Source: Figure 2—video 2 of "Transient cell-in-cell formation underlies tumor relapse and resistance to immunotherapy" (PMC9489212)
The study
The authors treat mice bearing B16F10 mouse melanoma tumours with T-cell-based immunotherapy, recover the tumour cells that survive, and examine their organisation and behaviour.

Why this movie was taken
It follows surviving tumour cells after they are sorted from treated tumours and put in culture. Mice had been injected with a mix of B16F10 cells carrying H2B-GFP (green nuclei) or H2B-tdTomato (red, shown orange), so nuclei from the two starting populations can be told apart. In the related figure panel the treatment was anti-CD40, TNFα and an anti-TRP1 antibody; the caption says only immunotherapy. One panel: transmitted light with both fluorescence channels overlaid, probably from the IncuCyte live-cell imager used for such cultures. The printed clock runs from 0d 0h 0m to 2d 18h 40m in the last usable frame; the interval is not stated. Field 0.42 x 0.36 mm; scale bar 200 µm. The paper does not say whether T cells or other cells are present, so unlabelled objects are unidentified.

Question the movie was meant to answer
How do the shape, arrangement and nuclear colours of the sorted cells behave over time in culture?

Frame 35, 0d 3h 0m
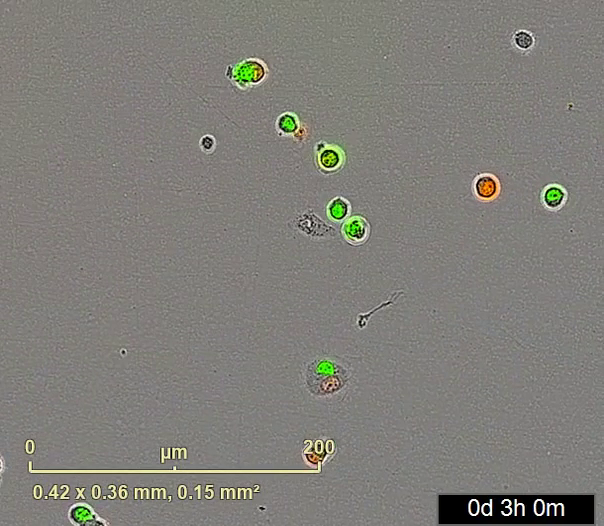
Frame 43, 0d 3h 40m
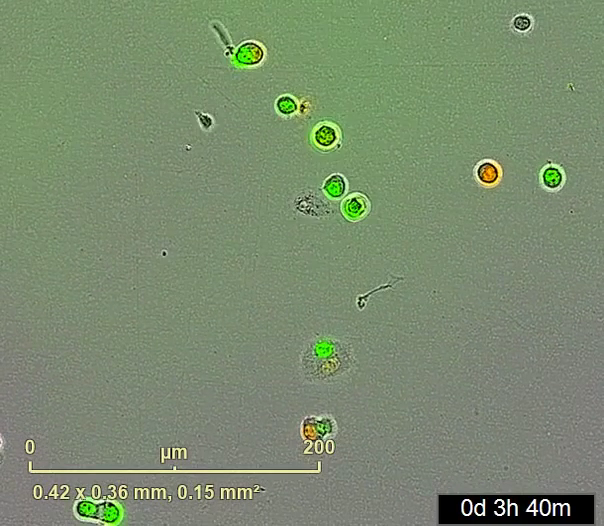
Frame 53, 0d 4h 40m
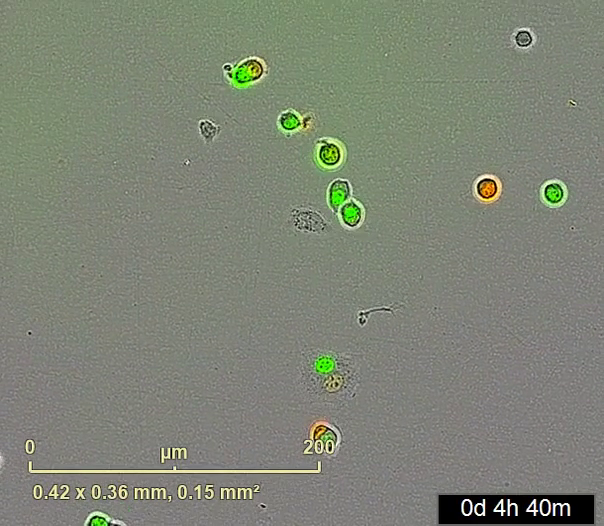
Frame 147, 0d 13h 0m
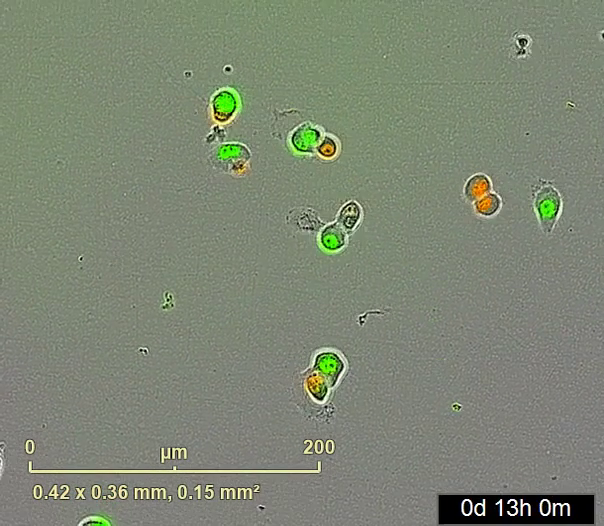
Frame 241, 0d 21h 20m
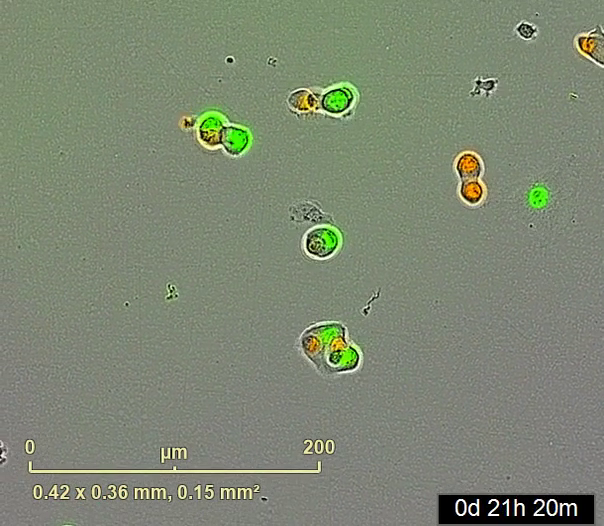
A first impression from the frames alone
A fused GFP–tdTomato cell may have divided, giving two matching nuclei that carry both reporters. Seen: this cell shows GFP and tdTomato nuclei side by side in one spreading margin from about 2 h 20 min. A bright GFP signal splits into two near 21 h, and both final nuclei share the same yellowish GFP signal. The notes measured tdTomato-range signal at about 0.37 of GFP after the inner bodies faded and 0.49 at the end, against about 0.2 in most other GFP nuclei. Known: when a fused cell with two nuclei enters mitosis, its chromosomes can mix, so both daughter nuclei would carry both histone reporters. Inference: this accounts for two nuclei with matching mixed signal better than glare from one side would. Uptake of histone from digested partners, stray light or bleed-through remain possible, and tracking through the crowded cluster is uncertain.

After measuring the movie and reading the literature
Two nuclei seem to carry both colour labels
In a movie cited as showing that no surviving melanoma cell carries both colour labels, one cell ends with two matching nuclei that each seem to carry both, which could mean that two tumour cells fused, although the fusion and the mixing were not seen directly.

The paper proposes that melanoma cells surviving immunotherapy sit inside one another and later separate unchanged, and cites this movie as showing no cell with both nuclear colours. One cell here (1 cell, 2 nuclei) seems to be an exception.

What could not be tested comes first. There are no raw channels, membrane marker, single-label controls or genotypes. Fusion, nuclear merger and metaphase were not seen.

Seen. A flat cell holds a bright GFP nucleus and a dim, mainly tdTomato nucleus under one outline. Mirror points rule out simple glare. The bright nucleus is red-negative until about f125. An orange and faint-green pair joins; the orange body becomes two with roughly similar total red. The dim nucleus is lost from view. Near 21 h the green nucleus becomes two equal ones (areas 190 and 188) with cluster GFP conserved. After a crowded interval, one broad flat cell has two matching nuclei, both green and evenly red, with red following nuclear texture. Nine of nine readings on GFP nuclei, from about four other nuclei and this cell's own earlier nucleus, are at or below about zero red. Red falls to zero just outside the edge. I judge a real double signal about 80% likely.

Inferred. Fusion followed by mixing of chromosomes at a nuclear division would explain a lost dim nucleus and two matching mixed ones. It is the documented route in stem-cell hybrids carrying similar labels (PMC5101832). Cytokinesis was not completed, so "divided" can apply only to nuclei. About 40%.

Against. The first two nuclei did not exchange red for hours, unlike the published heterokaryons. The dim nucleus held about 7k units of red and was not gaining, while the final pair held about 21k. Orange bodies were shrinking beside the nuclei, so uptake could supply that red. The later rise to 54k mostly follows two orange-nucleus cells moving over this one, and an orange reference body also rose 1.4-fold. Only one control was brightness-matched. The detector missed the nuclei in two sampled frames and flagged four other blobs.

Elsewhere. Fig 2 video 1 and fig 6 video 1 gave no convincing second case, and in the former a red nucleus divides beside a green one without mixing. Two movies cannot set a frequency.

Verdict. The observation holds. Its fusion-division reading leads its rivals but is not established. What is new is a single candidate that contradicts the caption-level claim; hybrids themselves are well known.

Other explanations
1. Fusion with histone exchange or interphase nuclear merger, and a separate green division. For: gives matched double nuclei; some pre-split readings are red (up to 21). Against: no exchange before f125. About 20%.

2. Uptake of H2B-tdTomato or DNA from the engulfed orange bodies, which lie beside the nuclei at f301-f405 and fade as they shrink. For: close in place and time, and supplies the red that pooling lacks; the arriving orange cells could add to the later rise. Against: red keeps rising after those bodies are gone, is nearly independent of distance from the new orange nuclei, and is even in both nuclei. About 20%.

3. Bleed-through, stray light, colour compression or gain. For: overlay only; one brightness-matched control; an orange reference body rose 1.4-fold. Against: nine of nine GFP readings red-negative, contact-only red in an abutting nucleus, sharp edge profile. About 12%.

4. Cell doubly labelled from the start, or a mistaken lineage through the rounded cluster at f249-f283. Against: the bright nucleus starts red-negative; two green nuclei are seen on both sides of the gap. About 8%.

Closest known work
PMC5101832 (opened), nearest: H2B-eGFP mesenchymal and H2B-mRFP embryonic stem cells fuse or undergo entosis. Heterokaryons exchange histones, and those that divide mix genomes into daughter synkaryons. Same: labels, and fusion alongside cell-in-cell. Differs: stem cells; real daughters; histone exchange seen.

PMC6406489 (opened): breast cancer x MSC double-fluorescent hybrids in vivo, under 0.5%. Differs: heterotypic; no filmed nuclear mixing in the passages read.

PMC8431460 (opened): review of tumour hybrids, entosis and heterokaryon-to-synkaryon transition.

PMC9489212 (opened): the source; denies double-positive cells and fusion.

Left as new: only one apparent double-positive cell among immunotherapy-surviving melanoma cells, in a movie cited as having none. A 2016 Anticancer Res paper on nuclear fusion of hybridizing cancer cells is in a reference list but was not retrieved.

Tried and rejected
- Glare or bleed-through as the whole explanation: disfavoured by nine of nine GFP readings, an abutting nucleus, edge profiles and mirror points.
- Gain change: not fully excluded; the orange reference body rose about 1.4-fold between f451 and f711, and the first version of this report was wrong to call it stable.
- Dim nucleus becoming one of the two orange bodies: disfavoured, not excluded; total orange varies by more than the dim nucleus holds.
- Metaphase from GFP compaction: not found.
- Timing of red entry: unreadable.
- Automatic search for double nuclei: 8 focal and 4 other flags in 15 main-movie frames, with misses at f425 and f473; too unspecific in clusters to give a rate.
- Repeats: none convincing in two informative movies.
- First reader's ratios: roughly reproduced (0.39-0.49 against 0.22-0.27), but intensity-dependent.

